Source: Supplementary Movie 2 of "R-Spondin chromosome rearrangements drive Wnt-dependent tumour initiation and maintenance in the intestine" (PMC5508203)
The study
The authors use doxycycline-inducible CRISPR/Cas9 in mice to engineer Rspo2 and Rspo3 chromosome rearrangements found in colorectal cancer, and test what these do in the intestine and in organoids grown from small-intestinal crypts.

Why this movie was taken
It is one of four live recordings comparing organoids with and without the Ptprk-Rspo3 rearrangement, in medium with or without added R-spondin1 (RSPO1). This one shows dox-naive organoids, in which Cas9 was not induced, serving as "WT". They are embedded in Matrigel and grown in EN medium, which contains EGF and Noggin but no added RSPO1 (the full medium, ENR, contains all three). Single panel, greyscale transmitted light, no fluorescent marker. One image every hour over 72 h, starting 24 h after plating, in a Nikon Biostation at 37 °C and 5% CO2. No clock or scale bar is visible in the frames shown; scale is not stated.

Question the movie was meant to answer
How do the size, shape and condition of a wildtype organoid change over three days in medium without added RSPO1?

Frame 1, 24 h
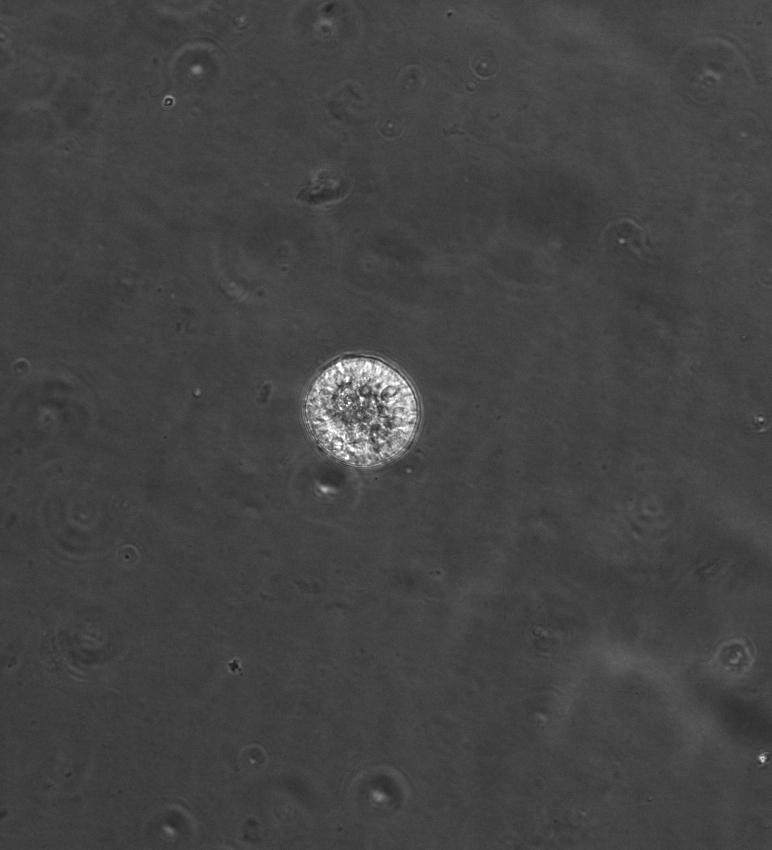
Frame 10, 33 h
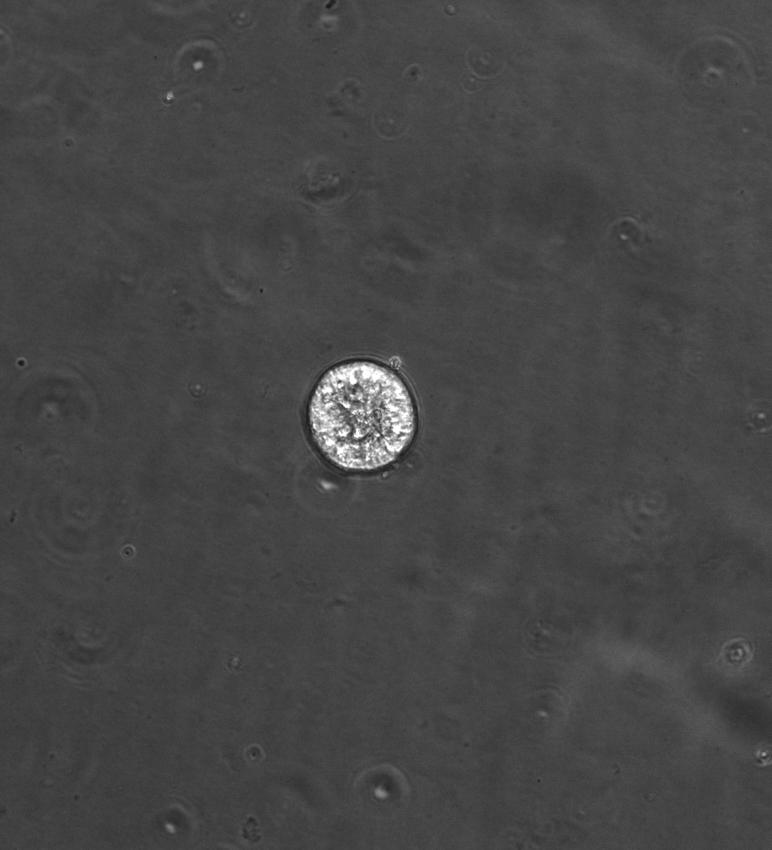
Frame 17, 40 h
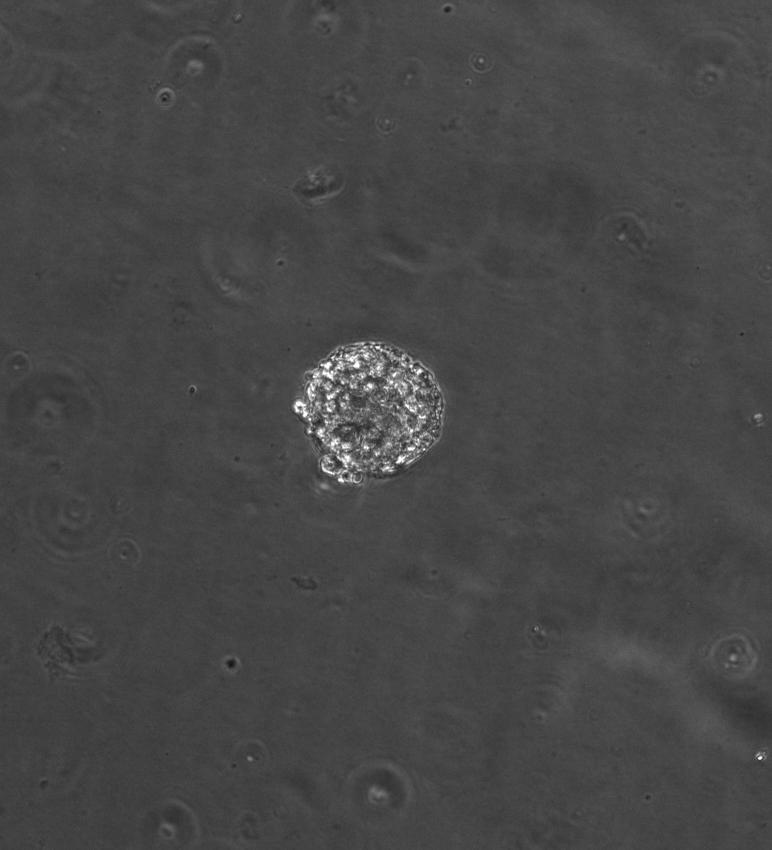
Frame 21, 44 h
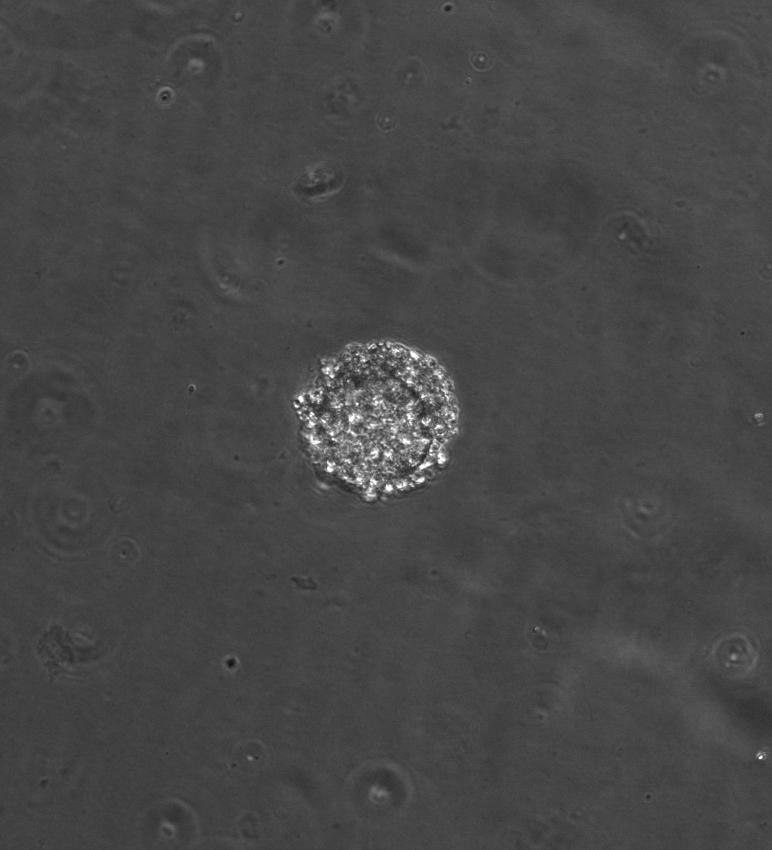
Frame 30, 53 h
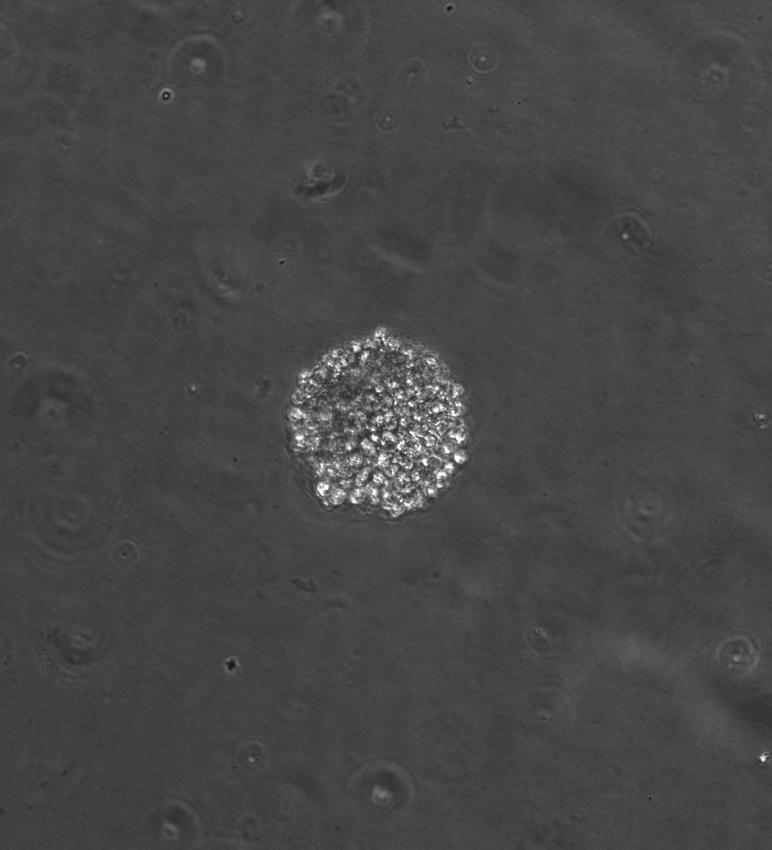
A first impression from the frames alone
After at least 12 h as a sealed sphere, the whole epithelium loses organisation within about two hours. Frames: the border is smooth and radial columns are visible through 36 h, one stretch is rough at 38 h, and by 40 h no columnar pattern remains anywhere. Knowledge: loss of Wnt support should deplete stem cells and slow renewal over days, with cells lost a few at a time, so near-simultaneous failure of differentiated and crypt cells is not the simplest expectation. Inference: the cells may cross a shared threshold (junction or tension failure, lumen rupture, anoikis-like death), or death may spread between neighbours. If this recurs, wildtype organoids without RSPO1 fail as a mechanical unit rather than by attrition. Rupture or local damage in this one organoid would look the same.

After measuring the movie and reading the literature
Starved gut organoid breaks outward, then goes still
In the one organoid filmed without R-spondin, the neat round wall was lost within about two to four hours, the mass spread to more than twice its area, and its texture kept changing for roughly another 20 hours before it went still; why this happened was not tested.

What cannot be tested comes first. There is one wildtype organoid in EN, no death, membrane or lumen marker, and one frame an hour. Cause, rupture and time of death are therefore untested, and nothing here can be extended to EN organoids in general.

Mouse intestinal organoids need R-spondin to keep their stem cells, so failure in EN is expected; the question was whether it comes all at once. In this organoid (1 of 1) the event is real. For 14 h it is a smooth sphere of steady size. At 37-38 h the lower margin roughens, at 39 h it bulges there and at the upper right, and by 40-41 h no columnar wall is visible. Area rises from 12,534 px at 38 h to 19,959 px at 41 h and about 29,000 px by 59 h. It breaks outward, not inward, and one-sidedly: the right edge moves about 40 px while the left hardly moves for eight hours.

Stillness comes much later. Local frame-to-frame correlation stays low until about 50 h, then rises and holds near 0.9 or more from 60 h; the other three movies stay at 0.29-0.62. Between, a shrinking inner body lies in a coat of round cells. Stillness suggests death, but there is no known-dead control, and the 20 h of change may be passive swelling.

Several measurements weigh against my reading. Background correlation dips at 38-40 h (0.55, 0.60) and debris sharpens, so a focus change coincides with the onset, although it cannot make lasting one-sided displacement. The early sign at 36 h lies within the range of the other movies, and brightness does not clearly fall until 38-39 h. My score for columnar order failed. Debris beside the lower margin confounds the first site.

The best account is local loss of cohesion, spilling of cells and later death (about 45%); synchronous death with passive dispersal is close (about 30%). 'Fails as a mechanical unit' is not established. No whole-organoid failure occurs in 0 of 3 other movies, but none is wildtype in EN.

The paper's stills caution further: many day 4 EN organoids look intact, and of three naive EN organoids in Fig. 3c, one shows fragments and two keep an outline. The passages read give no course of failure. PMC5814218 reports the same endpoint in EN. What is left is an undescribed hourly course in one example. Many EN organoids imaged every few minutes with propidium iodide, a caspase reporter and a membrane label would decide it.

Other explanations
1. Near-synchronous death at 37-40 h with swelling and passive dispersal (about 30%). For: rounded granular cells, eventual stillness. Against: one-sided spread and about 20 h of change; neither excludes it.
2. Damage or a poor fragment in this organoid, unrelated to RSPO1 (about 17%). For: n = 1; intact-looking day 4 EN organoids. Against: no stage jump at onset; failure without RSPO1 is expected.
3. Eversion or active migration of living cells (about 7%). For: inner body shrinks with cells outside. Against: no smooth everted layer; embedded human enteroids do not evert; ends still.
4. Focus or imaging artefact as main cause (about 1%). For: focus change at frames 16-17. Against: lasting one-sided displacement and 2.3x area.

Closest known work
Nearest: PMC5814218 (opened by keyword): mouse crypts in EN for 4 days fail to form enteroids. Same condition and outcome; endpoint only in the passages read. Left as new: the hourly course of failure in one organoid.
PMC5508203 (source; opened by keyword): wildtype does not proliferate without RSPO1; no course given.
PMC7295003 (opened by keyword): RSPO1 raises survival of organoid units from the second day; mesenchyme-containing material, population counts.
PMC6177203 (opened by keyword): tankyrase loss lowers Wnt, raises crypt apoptosis, impairs organoid survival; not abrupt break-up.
PMC6391775 (opened by keyword): eversion as a unit after ECM removal; here ECM is present and no ordered everted layer is seen.
PMC9079111 (abstract only): propidium iodide permeability assay, a suitable test for a breach.

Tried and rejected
Structure-tensor radial-order score: failed to separate intact from failed frames. Ring brightness as an early sign: frames 13-14 are at the frame 1-8 level, and it is focus-sensitive. Dark outer rim at frames 9-12 as precursor: coincides with stage and focus jitter. Background as a steady control: it dips at the onset, now reported. Movie 3 terminal bud, frames 62-72: swells and becomes lobed but keeps a smooth outline and columnar patches, no round cells shed; not counted as a repeat, though it shows that local disorder also occurs with RSPO1. Movie 1 rough bud tips and Movie 4 cells along the margin: local, organoid keeps growing. Stillness has no known-dead control.

